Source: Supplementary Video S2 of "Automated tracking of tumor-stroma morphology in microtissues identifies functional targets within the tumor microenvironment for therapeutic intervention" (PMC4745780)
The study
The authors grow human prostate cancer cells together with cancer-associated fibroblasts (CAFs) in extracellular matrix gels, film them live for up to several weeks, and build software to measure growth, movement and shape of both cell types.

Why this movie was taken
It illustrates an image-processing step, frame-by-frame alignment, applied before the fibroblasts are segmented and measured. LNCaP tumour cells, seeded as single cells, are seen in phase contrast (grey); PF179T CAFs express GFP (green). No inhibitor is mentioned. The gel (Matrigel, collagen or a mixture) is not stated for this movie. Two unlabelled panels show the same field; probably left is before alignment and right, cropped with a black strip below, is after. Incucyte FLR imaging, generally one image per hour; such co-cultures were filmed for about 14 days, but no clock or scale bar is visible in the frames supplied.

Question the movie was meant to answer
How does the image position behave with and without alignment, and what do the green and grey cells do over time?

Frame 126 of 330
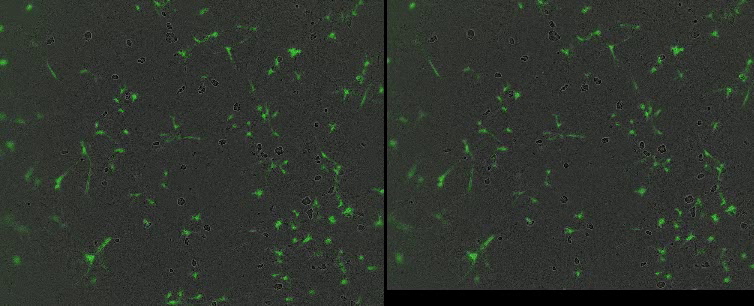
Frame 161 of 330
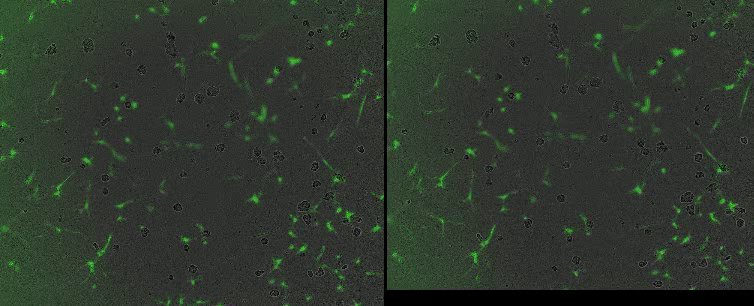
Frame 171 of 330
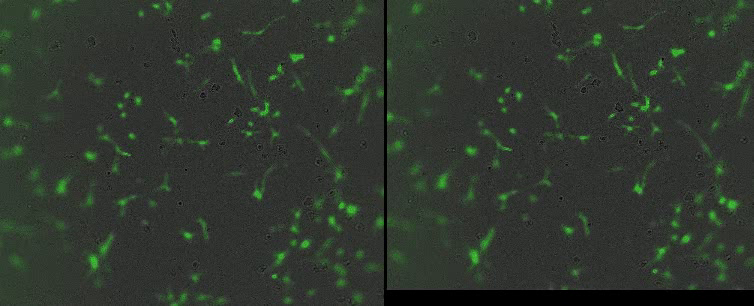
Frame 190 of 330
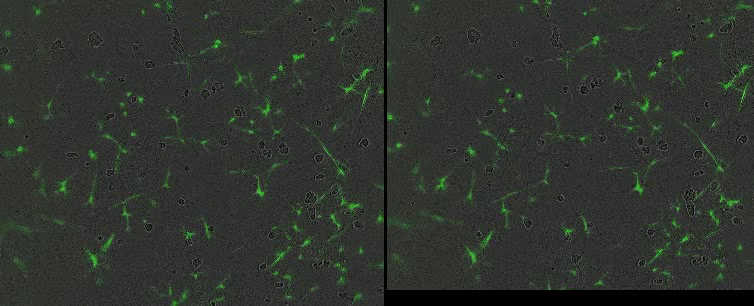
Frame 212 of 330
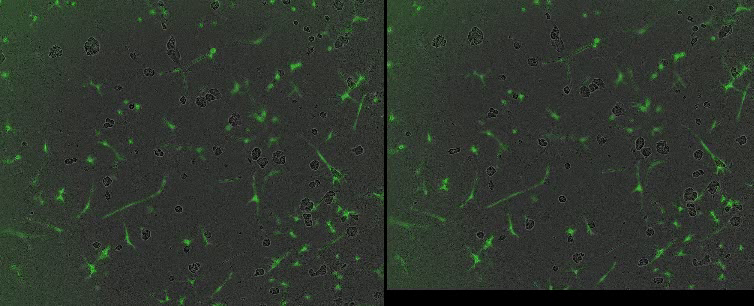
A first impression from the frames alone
A CAF that migrated in stays at a small ringed body, becomes hollow, and ends as a granular body edged with GFP speckles. The CAF that travelled about three body lengths stops where a dark ringed body overlaps the chain (about 132 to 190). It keeps a long tail until about 212. It then broadens into a triangle with a GFP-poor interior (about 212 to 236), loses the tail, and from about 254 is an elongated granular body outlined by GFP speckles, pressed against a colony. The order and persistence suggest one event: the CAF may be wrapping or engulfing a tumour cell, be partly engulfed itself, or be vacuolating or dying slowly. Overlap at different depths remains possible. The shapes are seen; wrapping and engulfment are inference.

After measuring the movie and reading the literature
Fibroblasts cover a tumour colony as it grows
In one filmed event, fibroblasts spread around a small prostate cancer colony that was already there, and what looked like a fibroblast going hollow is that colony growing beneath or inside them, first as a teardrop and then as a two-lobed body.

What this film cannot settle comes first: there is one focal plane, one event, no force test and no death dye. Full enclosure and mechanical moulding are therefore inferred.

In 1 event in 1 well, the 'hollow fibroblast' is best read as a tumour colony covered by fibroblasts. Video S1C shows the same well at higher magnification and S3 its sharper GFP. The dark body is already there at frame 40-60, as one or two cells, before any fibroblast touches it. A resident fibroblast reaches it at about 100-130 and the long-tailed migrant at about 126-150.

The body then grows as a teardrop running into the tail. Its area goes from 648 px at frame 195 to 2088 at 327, and GFP lies along 80-100% of its projected edge in 6 of 6 printed frames between 207 and 267. The tail shortens after about 225. By about 288 the body has a waist and it ends two-lobed. Because it grows and is multicellular, engulfment of a tumour cell is not supported.

Several measurements limit the claim. GFP edge cover falls to 0.37-0.59 after frame 279, so a lasting cage is not shown. The colony axis matches the tail within 10 degrees in only 6 of 10 frames, some with poor masks. Unwrapped bodies can be as elongated. Growth was about 3.2-fold here, against 4.5-fold and 2.1-fold in two neighbours, so no growth effect can be claimed. Bright GFP moves between late frames and lies near the waist in 10 of 15 frames, where about 5 might be chance; surface and interior cannot be told apart. Summed GFP persists, but includes the resident cell.

No full sheath was seen in 2 independent wells sampled by eye, collagen and Matrigel; one collagen colony partly overlapped a fibroblast strand. The alignment jump at 285-286 moves everything and is unrelated.

The source paper describes these fibroblasts surrounding, touching and pulling organoids, and its Figure 2A appears to show this field without comment. Supplementary figure images, including S5, were not opened. The nearest paper opened, PMC10618488, shows fibroblast rings sliding over and deforming tumour clusters, with forces measured. What is left as new is a long history of a few fibroblasts on a founding colony: a single example of a known behaviour.

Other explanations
1. Overlap at different depths without contact (about 15%). For: single plane; falling GFP edge cover; axis mismatch in 4 of 10 frames. Against: the colony tip runs into the tail and GFP follows the expanding outline in S3.
2. CAF engulfs or phagocytoses the tumour cell (about 2%). Against: the body keeps growing, is multicellular and is not digested.
3. CAF vacuolating or dying as the cause of the hollow (about 4%). Against: the hollow coincides with the older colony; nearby GFP persists. But the GFP sum includes the resident CAF, so it does not prove that the migrant survives; late fragmentation is not excluded.
4. A different body or cell passing through focus (about 4%). Against: continuous following by eye in three renderings. For: automatic tracking failed before f240, and f136-138 are out of focus.
Separate question, a late sequel compatible with the main explanation (about 20%): a CAF crawls into the cleft or is partly swallowed by the colony. The waist and the brightest mid-colony GFP fall within 4 px in 10 of 15 sampled frames from f288; 5 of 15 do not (288, 294, 297, 318, 327). About 5 of 15 would be expected by chance under a rough uniform estimate, and frames are not independent. Surface and interior cannot be separated.

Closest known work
Nearest: PMC10618488 (opened in passages). CAF rings surround cancer clusters, slide over them, deform them and produce buds through myosin contractility, including with tumour organoids. Same: CAFs cover and reshape a tumour cluster. Differs: multicellular rings, forces measured; here about two CAFs on a colony that began as one or two cells, no force test.
PMC10805323 (opened in passages): contractile fibroblast loops round branch necks of mammary organoids, with contact-dependent branching also in cancer spheroids. Same: fibroblast at a constriction. Differs: tissue, causal tests.
PMC10869726 (opened in passages): fibroblasts envelop cancer spheroids only under confinement and compressive stress. Same: enwrapping. Differs: here a gel, no capsule.
PMC13684131 (not opened, abstract only): predicts CAFs in spheroid cores. PMC6695441 (not opened, abstract only): non-professional phagocytosis.
Left as new: a days-long history from a founding one- or two-cell body in gel, with few CAFs. That is a detail of a known behaviour.

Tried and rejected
Automatic backward tracking lost the colony before f240; hand-seeded masks replaced it and still leaked at several frames (84, 108, 144, 183, 189, 225, 261).
Moulding by elongation alone: not supported as distinctive, since unwrapped objects are also elongated (up to 2.04 for c1 at f230, 2.60 for one object at f326).
Growth effect: cannot tell. The covered colony grew about 3.2-fold (648 px at f195 to 2088 at f327), a bare neighbour about 4.5-fold (481 at f210 to 2162 at f330) and another about 2.1-fold (1063 at f210 to 2209 at f330), by different mask settings. Slower growth is not excluded.
End-frame GFP rim survey, S1C f326: this colony 0.31; 16 of 17 other objects 0.23 or lower; one at 0.44 lies in a CAF-rich patch and was not checked. In S1A one colony was split into pieces with 0.30 and 0.32, so rim GFP alone is not specific to wrapping.

